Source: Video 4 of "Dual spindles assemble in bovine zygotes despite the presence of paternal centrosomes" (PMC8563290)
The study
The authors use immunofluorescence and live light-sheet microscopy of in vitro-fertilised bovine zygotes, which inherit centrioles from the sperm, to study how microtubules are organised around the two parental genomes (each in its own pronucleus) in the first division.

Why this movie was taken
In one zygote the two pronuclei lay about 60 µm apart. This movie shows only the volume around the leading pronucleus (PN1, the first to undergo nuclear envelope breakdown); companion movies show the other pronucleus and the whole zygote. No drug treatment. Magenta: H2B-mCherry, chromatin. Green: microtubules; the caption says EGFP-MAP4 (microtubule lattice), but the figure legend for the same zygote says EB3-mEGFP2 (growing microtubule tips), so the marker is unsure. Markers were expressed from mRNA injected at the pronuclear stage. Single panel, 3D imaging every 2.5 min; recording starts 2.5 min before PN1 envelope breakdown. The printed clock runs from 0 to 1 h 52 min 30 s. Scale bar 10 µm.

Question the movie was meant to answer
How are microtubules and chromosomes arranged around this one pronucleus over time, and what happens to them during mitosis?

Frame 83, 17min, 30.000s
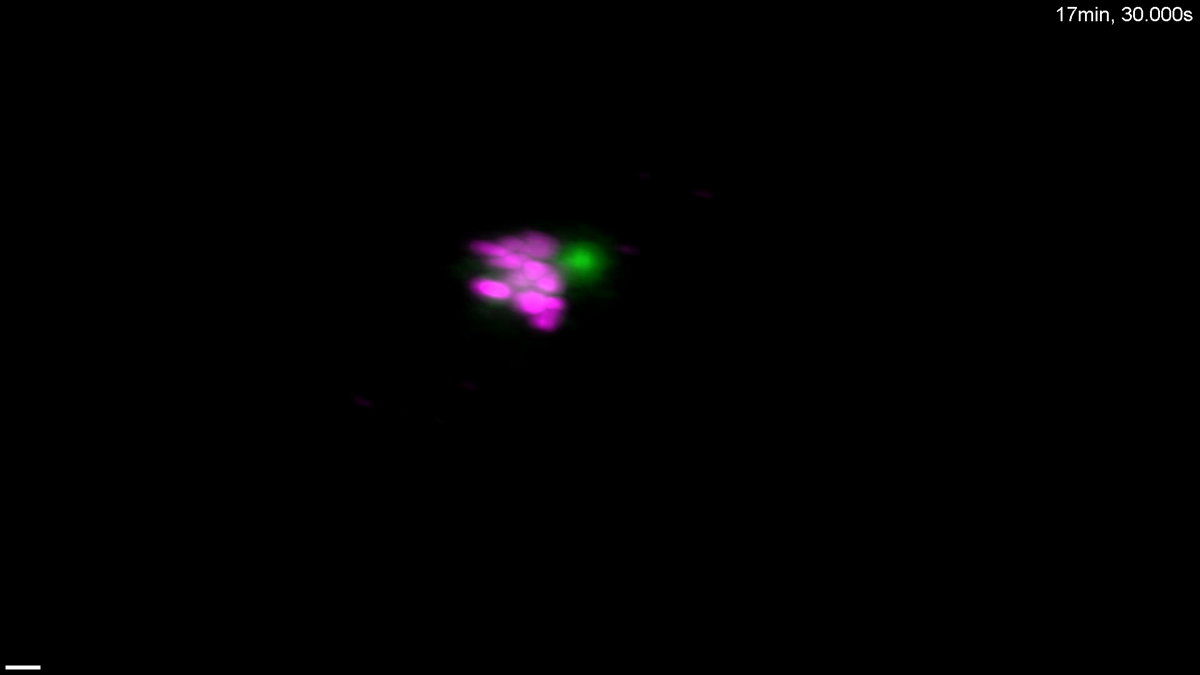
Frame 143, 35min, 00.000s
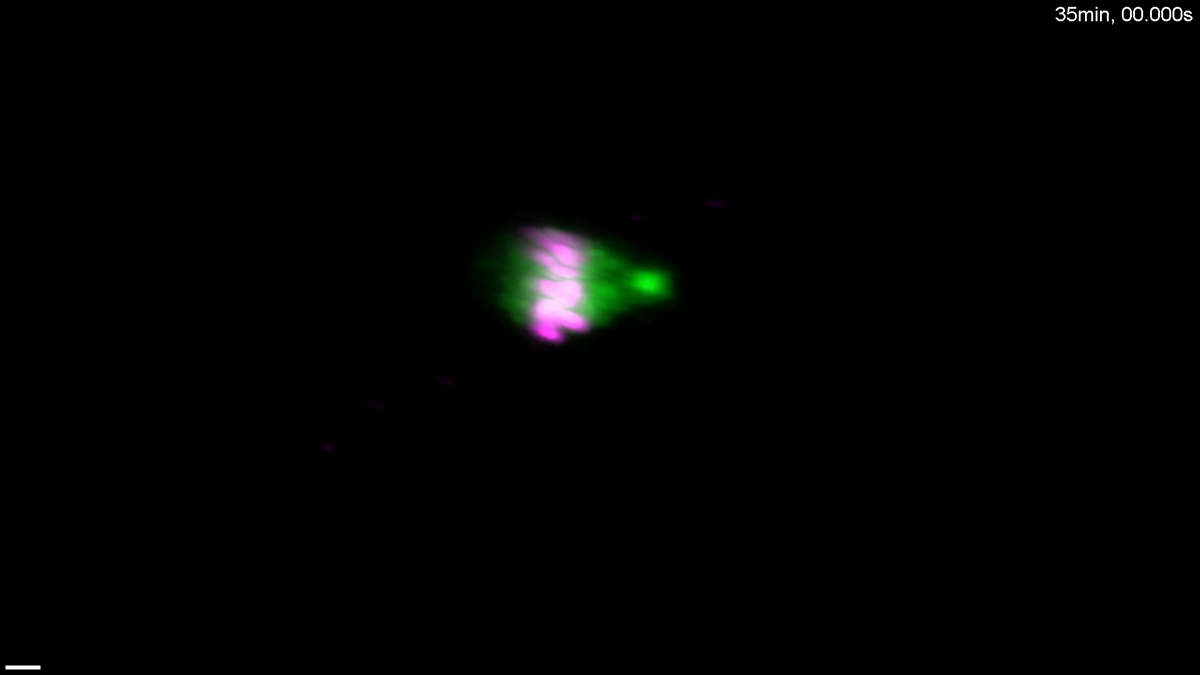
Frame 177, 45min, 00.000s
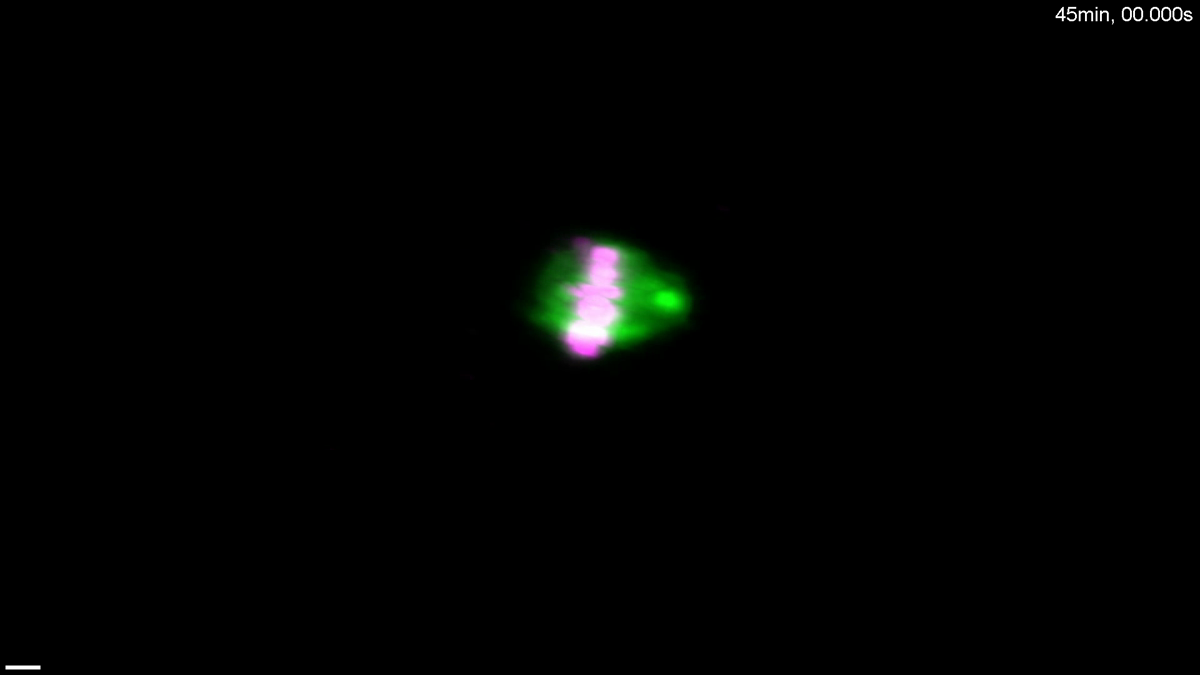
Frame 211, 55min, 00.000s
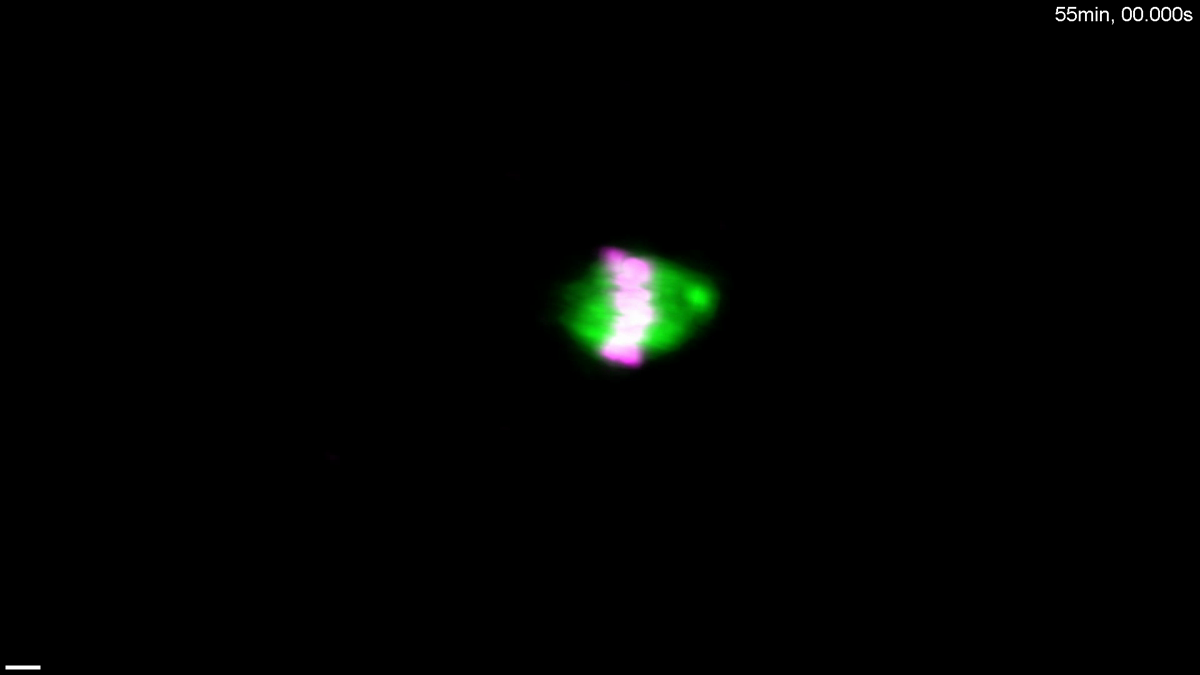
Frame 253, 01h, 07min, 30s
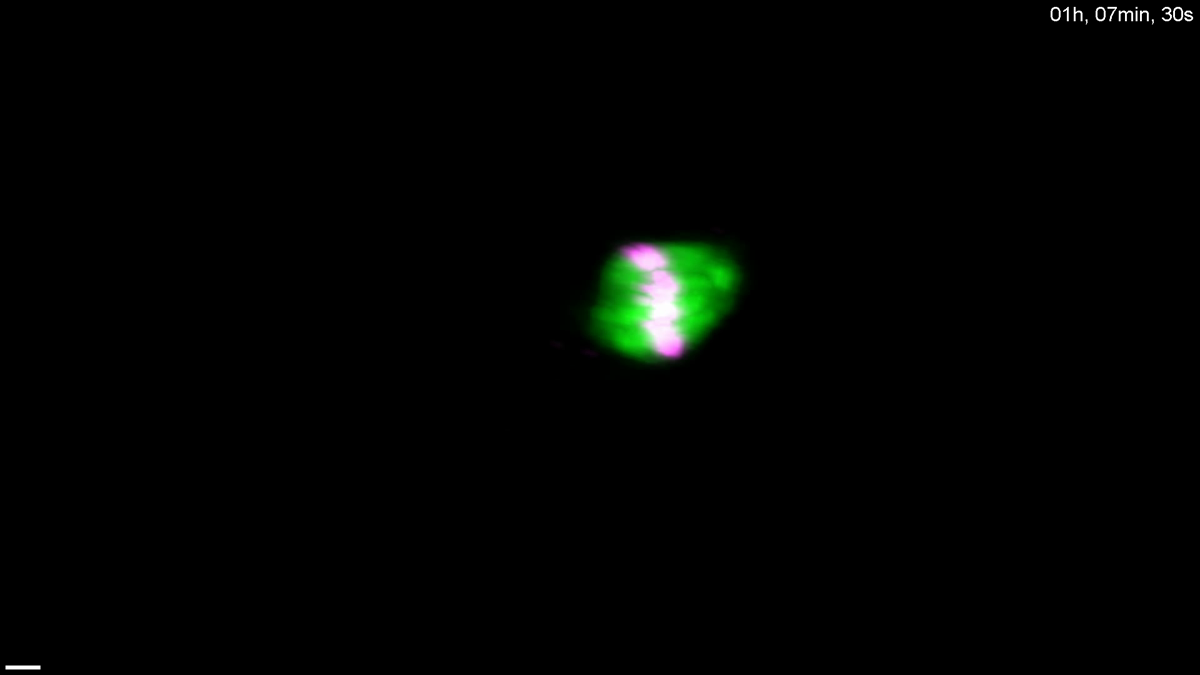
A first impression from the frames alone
One evident aster, yet a full two-sided spindle whose far end never shows a bright focus in metaphase. Seen in frames: microtubules surround the chromosomes by about 15 min, thicken on both sides by 32.5 min, and build a far half as dense as the aster half. Its end stays broad, ragged and without a bright focus from every viewpoint at 1 h 35 min. Established: chromatin can drive microtubule nucleation through RanGTP and branching. Inference: this genome builds a hybrid spindle with one centrosomal and one acentrosomal pole. That would mean the two inherited centrosomes need not both serve one genome, and that each parental genome can organise its own spindle.

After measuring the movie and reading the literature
One-centrosome spindle still builds two matching halves
In one cow embryo whose two parental nuclei lay far apart, the chromosomes of one parent built a full two-sided spindle although only one side had a visible centrosome aster, which is a main result that the source paper itself reports for this same embryo.

A cow zygote gets two centrosomes from the sperm and one set of chromosomes from each parent. When the pronuclei fail to meet, each can end with one centrosome. The first reader saw one such pronucleus build a spindle with two full halves but only one bright pole.

What the test cannot show comes first. The movie has no centrosome label and no regrowth experiment, so absence of a centriole at the far pole and the site of nucleation are untested in this embryo. Everything here is one zygote.

The pixels support the observation for 1 of 1 PN1 spindle. Green starts as one spot, covers the chromosomes by 15 min and forms a complete body between 30 and 45 min. The far half is 0.33 of the near half at frame 55, 0.69-0.93 at 30-52.5 min, and 0.93-1.07 at all 14 frames from 55 min to the start of the rotation. So equal density is right for metaphase, slightly early before it.

The missing far focus needed care. A fine detector returned something opposite the aster in 54 of 72 PN1 frames and 51 of 70 frames of the two-centrosome Video 1, so score alone does not separate them. Position does. In Video 1 the second focus stands beyond the body, 22-28 um out and diametrically opposite, in 4 of 4 frames; in PN1 the opposite hits mostly lie in or at the edge of the body, 8-16 um out, and shift between frames, with one faint exception beyond 20 um in 12 frames. A coarser detector agrees but missed many true foci. The defensible statement is 'no bright, separate, persistent far focus'. A weak focus inside the body is not excluded.

The sister pronucleus has its own aster and a similar two-sided body, which argues against both centrosomes sitting at PN1. It is the same embryo, not a repeat.

The best explanation is a spindle with one centrosomal and one acentrosomal pole, assembled mainly around chromatin. The paper supplies the missing tests in other zygotes: 77% of distant spindles monocentrosomal, half ratio 1.21 (n = 11 spindles, 6 embryos), regrowth at chromosomes equal to centrosomes (n = 3). It describes this very zygote, cites this video and draws one centrosome. RanGTP and augmin are discussed there, not tested.

The nearest other opened paper reports private parental spindles in cow zygotes. The finding is real, reasonably interpreted and already published. The early lead of the aster side is the only leftover, too weak at n = 1 to pursue.

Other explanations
1. A second, weak centrosome at the far pole, hidden in the body. Against: several views, a separate aster on PN2, no persistent off-body focus. For: in-body texture scores up to 53 would mask a weak focus. No marker in this zygote. About 4%.
2. Both centrosomes in the single PN1 aster. Against: PN2 has its own aster; ipsilateral pairs were 2% of proximate spindles. About 1%.
3. Far half mainly supplied by microtubules made at the aster and moved across. For: far/near rises from 0.33. Against: other zygotes show regrowth at chromosomes and a centrosome-free genome nucleating. Needs washout in a distant spindle with both halves scored; cannot be run on this movie. About 12%.
4. Saturation or projection produces the equality. Against: ratio already 0.97 at frame 113 without saturation; the paper's fixed-cell ratio agrees. About 3%.

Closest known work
PMC8563290 (source, opened): same zygote, same observation, same conclusion. PMC9528162 (opened at spindle/centrosome passages): bovine zygotes with two 'private parental spindles'; same separate spindles and missegregation, but no half-spindle structure in the passages read. Abstract only: PMC10284841, chromosomes alone form spindles by branching nucleation in Xenopus extract; PMC9485224, centrosome-derived dual spindles in Drosophila fused cells. Left as new: nothing established; only the leftover named under novel_case.

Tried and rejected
DoG focus ratio: body texture mimics foci and the 40-um limit was reached in rotation. Isolated-peak search outside the body: failed its Video 1 control, negative not used. 5-um top-hat: finds the opposite focus in only 3-4 of 10 Video 1 frames, so low to moderate sensitivity, and it even missed the aster in some frames. 4-um top-hat score: does not discriminate, 54/72 against 51/70; only position does. Rotation frames not counted as time points.

